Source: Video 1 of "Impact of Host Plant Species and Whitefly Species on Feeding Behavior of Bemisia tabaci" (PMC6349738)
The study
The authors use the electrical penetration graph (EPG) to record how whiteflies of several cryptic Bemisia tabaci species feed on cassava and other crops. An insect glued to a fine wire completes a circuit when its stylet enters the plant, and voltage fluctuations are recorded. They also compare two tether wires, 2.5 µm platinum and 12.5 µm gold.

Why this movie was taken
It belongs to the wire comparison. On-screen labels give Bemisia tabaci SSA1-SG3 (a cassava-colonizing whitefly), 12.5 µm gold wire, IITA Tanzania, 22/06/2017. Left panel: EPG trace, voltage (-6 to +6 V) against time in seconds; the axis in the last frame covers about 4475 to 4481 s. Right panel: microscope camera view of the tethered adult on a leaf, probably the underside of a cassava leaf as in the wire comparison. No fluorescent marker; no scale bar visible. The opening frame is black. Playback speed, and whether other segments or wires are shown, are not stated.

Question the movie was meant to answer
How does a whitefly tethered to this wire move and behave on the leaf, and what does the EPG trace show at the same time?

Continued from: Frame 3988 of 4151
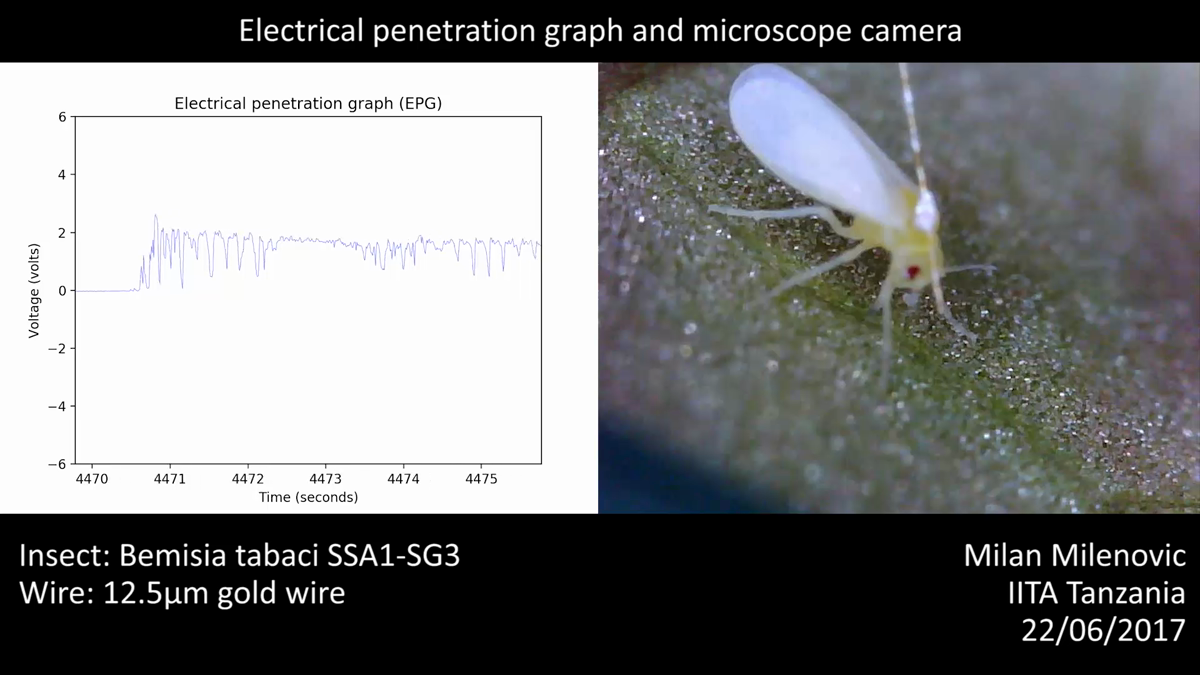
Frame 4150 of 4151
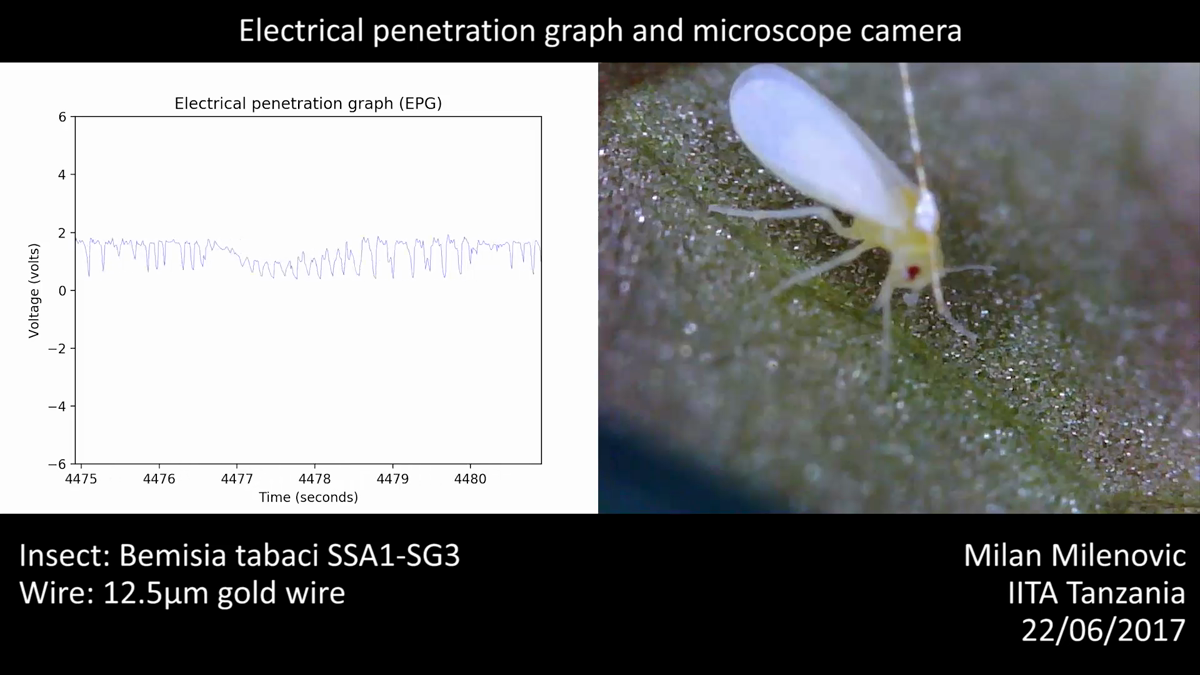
The whitefly on the gold wire keeps working its third probe to the end of the movie, now more than 10 s long, with feet and body still. Its EPG dips from about 1.7 to 0.5 V in bouts, then from about 4476.6 s the upper level sags over half a second to near 1 V. Oscillations of roughly six per second continue through the sag, and their peaks climb back by about 4478.6 s while the troughs stay near 0.5 V.

The rhythm therefore probably persists while something slower, perhaps saliva flow or stylet position, changes the conductance. The gradual, reversible sag does not resemble the abrupt fall below 0 V typical of cell puncture, so this still looks like pathway activity without evidence of phloem contact.

The gold-tethered whitefly can step, turn, probably groom, and probe repeatedly. The one probe seen from start to finish, about 84 s, was far shorter than the platinum insect's, but one insect per wire cannot show that the wire caused this.

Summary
An adult whitefly feeds by threading stylets from its labium into the leaf, with saliva easing the way. While the stylets are in the leaf, insect and plant complete the EPG circuit; when they leave, voltage returns to about 0 V. The platinum-tethered whitefly walked onto a vein, paused from about 3736 s and began probing at 3744.3 s. Its exposed labium shortened as its head sank by about a tenth of body length. At least four brief falls below 0 V, near 3963, 4264, 4567 and 4682 s, probably marked punctures of living cells, but sustained phloem feeding was not shown. At 4964.3 s it withdrew and walked away, after a roughly 20-minute probe shown mostly speeded up.

The gold-tethered whitefly was already probing at 4330.3 s and stopped at 4342.5 s, then probed from 4352 to 4436.2 s. It probably groomed at 4447 to 4452 s, sidestepped, and started a third probe at 4470.6 s that was still running at 4480.9 s. Its traces resemble pathway activity, with no evidence of cell puncture or phloem contact.

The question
The movie answers this partly. On gold wire, the whitefly takes small steps, twists, parts its wings and holds still for most of each probe (frames 2503, 3016, 3358, 3475, 3988 and 4150). The EPG stays near 0 V between probes, jumps at stylet entry, then shows plateaus near 1.5 to 1.8 V with bursts of dips at roughly four to seven per second. The largest body shifts follow the voltage collapse, but slight movements come first: a faint sway about 1 s before the first withdrawal, and a small rise with foreleg stepping about 5 s before the second. These may be the insect's own withdrawal; a pull by the wire cannot be excluded. The platinum-tethered insect walked farther and probed longer (frames 577 to 1927). With one insect per wire, partly speeded-up clips and different dates, the movie cannot attribute these differences to the wire.

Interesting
First, both whiteflies produce rhythmic voltage changes at several per second. On platinum they ride on slow swells every 4 s or so early in the probe (3749 to 3761 s), and on gold the rhythm continues through a slow sag at 4476.6 to 4478.6 s (frame 4150). A repeated stylet or salivary motor pattern may run alongside a slower process. The rhythm is clear; its source is a guess. Imaging stylets in a transparent artificial diet during EPG could test it.

Second, the platinum insect's labium shortened during its probe and lengthened at withdrawal (frames 1603 and 1909), whereas the gold insect's head kept its height for over a minute of its 84 s probe. Exposed length might report stylet depth. I am moderately confident, as head tilt and different views could contribute. Side-view measurements compared with sectioned salivary sheaths would test it.

Third, the gold insect curled its abdomen and swept its hind legs between probes (frame 3358). Wax grooming uses the hind tibiae in other whiteflies (PMC11303819), so it is the likeliest reading, but honeydew disposal or irritation from glue remain possible; confidence is low to moderate. Comparing how often untethered, glue-only and wired whiteflies do this, with close-up imaging for wax or droplets, would separate these.

